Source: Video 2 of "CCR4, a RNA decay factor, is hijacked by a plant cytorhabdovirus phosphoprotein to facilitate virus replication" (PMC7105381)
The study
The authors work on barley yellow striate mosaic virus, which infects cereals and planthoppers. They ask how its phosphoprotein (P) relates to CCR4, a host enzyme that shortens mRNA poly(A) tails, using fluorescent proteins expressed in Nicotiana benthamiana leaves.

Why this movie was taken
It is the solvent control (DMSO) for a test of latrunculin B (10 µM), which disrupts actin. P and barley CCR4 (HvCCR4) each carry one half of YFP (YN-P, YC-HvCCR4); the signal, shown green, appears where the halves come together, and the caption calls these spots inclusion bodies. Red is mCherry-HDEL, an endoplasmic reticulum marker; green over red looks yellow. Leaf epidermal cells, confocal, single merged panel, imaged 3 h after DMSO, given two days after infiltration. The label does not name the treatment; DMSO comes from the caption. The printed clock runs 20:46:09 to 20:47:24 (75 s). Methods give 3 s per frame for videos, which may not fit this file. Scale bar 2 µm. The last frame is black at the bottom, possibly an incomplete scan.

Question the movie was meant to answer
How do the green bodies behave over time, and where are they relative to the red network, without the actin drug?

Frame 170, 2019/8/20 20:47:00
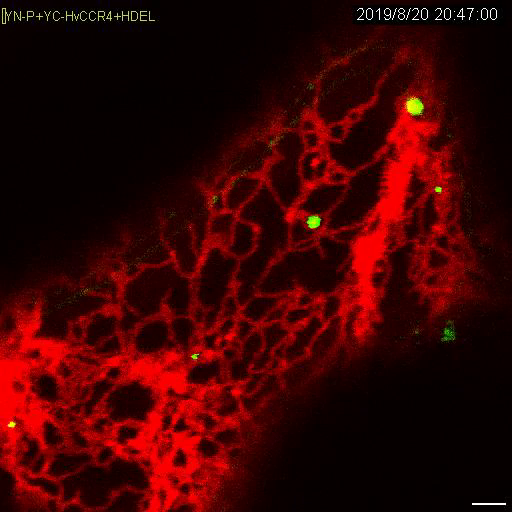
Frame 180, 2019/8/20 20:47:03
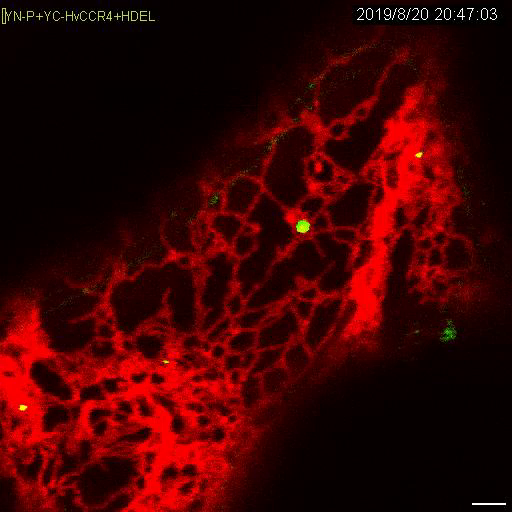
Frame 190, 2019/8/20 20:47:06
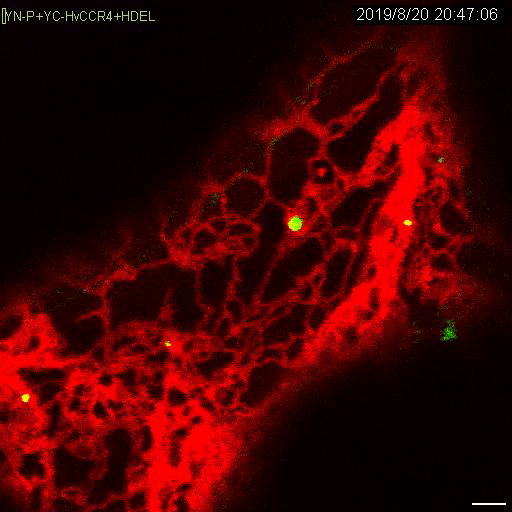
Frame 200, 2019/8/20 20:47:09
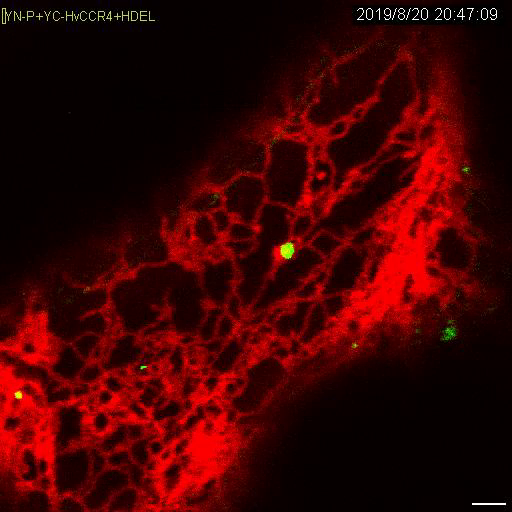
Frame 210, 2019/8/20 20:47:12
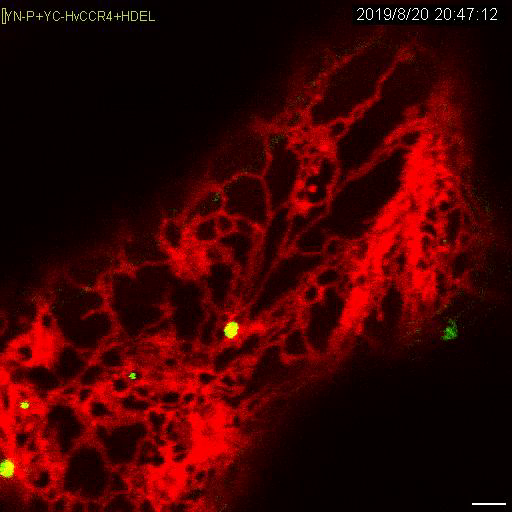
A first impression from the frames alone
Medium body repeats a small body's path, including its turn, about 12–15 s later, after the ER there has been rebuilt. Seen in frames: between 20:46:57 and 20:47:03 the small body that started beside the large mesh heads away from the narrow end, then turns toward the opposite margin, about 1.8 µm in the last step. The medium body does the same between 20:47:12 and 20:47:18. By my estimate from the sheets, its turning point and its 20:47:18 position lie within about 1 µm of the small body's positions at 20:47:00 and 20:47:03. Its step on this segment is also similar (about 2.0 µm in 3 s). The ER meshes and strands at this place are different in the two passes. Inference: a route that outlives the visible ER pattern, such as an unlabelled actin bundle or a stable flow channel, may guide bodies of different size. That would separate 'following a track' from 'riding a particular piece of ER'. The notes treat the two runs separately. Limits: two bodies only, 3 s steps, and the small body's identity across 20:47:00–20:47:03 is probable, not certain.

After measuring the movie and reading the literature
Two viral bodies share one step, not a path
In one plant cell, a medium viral-protein body made nearly the same sideways step that a small one had made 15 seconds earlier at almost the same place, but the two arrived and left differently, so a shared track is possible but not shown.

The claim needs three things: that the medium body retraced the small body's path, that the match exceeds chance, and that something other than the visible ER guided both. The first came out against the claim, the second is mixed, and the third cannot be tested here because actin is not labelled.

What is seen is 1 matching step, in 1 pair of bodies, in 1 cell. The movie is 27 images at 3 s. The small body dropped 2.4 µm and then went 1.8 µm left (20:46:57-47:03). The medium body came down 2.6 µm and then went 2.1 µm left (20:47:12-47:18). After drift correction the turning points are 1.08 µm apart and the next positions 0.54 µm apart, 15 s later in both cases. The small body is safely linked, and of 10 listed pairings of steps by different bodies only this one matches at both ends.

'Repeats the path' is too strong. The medium body arrived up to 2.2 µm from the small body's line, then stepped back and parked, while the small body zigzagged on. At the best of 12 lags the mean separation is still 2.2 µm. Random shifts within 3 µm give an equally close path 43% of the time, and an equally close turn in 6.5%, or 12% if any of the three run steps may match. Shuffling step order gives about 1%. These nulls disagree, and the pair was chosen after viewing.

The ER there was largely rearranged between the passes, but it rearranges within a single 3 s step (correlation 0.23, against 0.59 in a quieter zone). Different meshes 15 s apart are what any passage here would show.

A transient regional movement is also possible. During the medium body's left step the small body, 5.9 µm away, moved in parallel. Yet the interval before was opposed, and the two shared a general direction in only 15 of 25 intervals. ER patch matching did not decide it.

The ordinary explanation suffices: traffic through a broad corridor, in a system where bodies stop under LatB. The source paper reports actin/ER traffic but no routes; its still series of this experiment follows the large body and ends before the medium body's run. Later work on this virus ties P granules to ER and actin, and successive organelles turning on one visible actin loop are published for root hairs. What is left as new is a single two-body comparison. None of the four other movies opened could test it. The step is real, the shared path is not established, and the cause is untested.

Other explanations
1. A persistent unlabelled actin bundle or junction guides both bodies (about 20%). For: a similar left step 15 s apart though the ER is rearranged; shuffle 1%. Against: turning points 1.08 µm apart, entries 2.2-2.5 µm apart, the medium body reverses at once, shift null 5-34% depending on radius. The needed test, an actin marker at subsecond interval with many passages, cannot be run here.
2. Regional flow or moving ER (about 15%). For: during the medium body's left step the small body, 5.9 µm away, moved 1.80 µm in parallel (cosine 0.96); of the 3 intervals in which both moved over 1 µm, 2 were parallel (cosine above 0.7). On the medium body's previous step the ER patch matched best at (-22,+44) px against the body's (-22,+38). Against: over all 25 intervals the two moved in broadly the same direction in only 15, little above half; the interval before was opposed (cosine -0.38); ER matching in the turn zone shows no clear leftward shift (best r 0.31-0.35); the lower-left body did not join in.
3. Drift or repeated frames: excluded as cause (about 0.2 µm drift over the lag; frame check).
4. Mislinked small body: unlikely.

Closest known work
Nearest, PMC8887900 (opened): the same virus's P granules are tethered to ER, their dynamics correlate with ER over time, and LatB reduces ER streaming and granule traffic. Left as new: only the comparison of two successive bodies at one place, n = 1.
PMC3953408 (opened): in root hairs, 19 mitochondria turned round on the visible F-actin loop in 16 s. Same idea, a fixed actin bend used by successive cargoes, with actin seen; different cargo and cell.
PMC2504477 (opened): myosin-labelled F-actin coincides with tracks of fast organelles; no viral bodies.
PMC13680970 (opened): separates direct from indirect or flow-driven motion in N. benthamiana epidermis; its authors suggest ER movement does not cause a general hydrodynamic flow, which speaks against rival 2 in its simple form.
PMC4033215 (opened): persistence maps of ER under myosin tails; no cargo routes in passages read.
Fang et al. 2019, the authors' earlier P-body paper, did not come up in the searches and was not read.

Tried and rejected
Drift as cause (too small). Mislinking (no competitor closer than 3.9 µm). Splicing (27 images, steady 10-frame repeats). Whole-path repetition (shift null 43%, shuffle 6%; mean separation 2.2 µm at the best lag). ER patch matching in the turn zone: inconclusive, since even a quiet control patch gives only r = 0.55 between images. Steady co-movement of the two bodies: 15 of 25 intervals, not convincing. Follow-the-leader elsewhere: not testable.

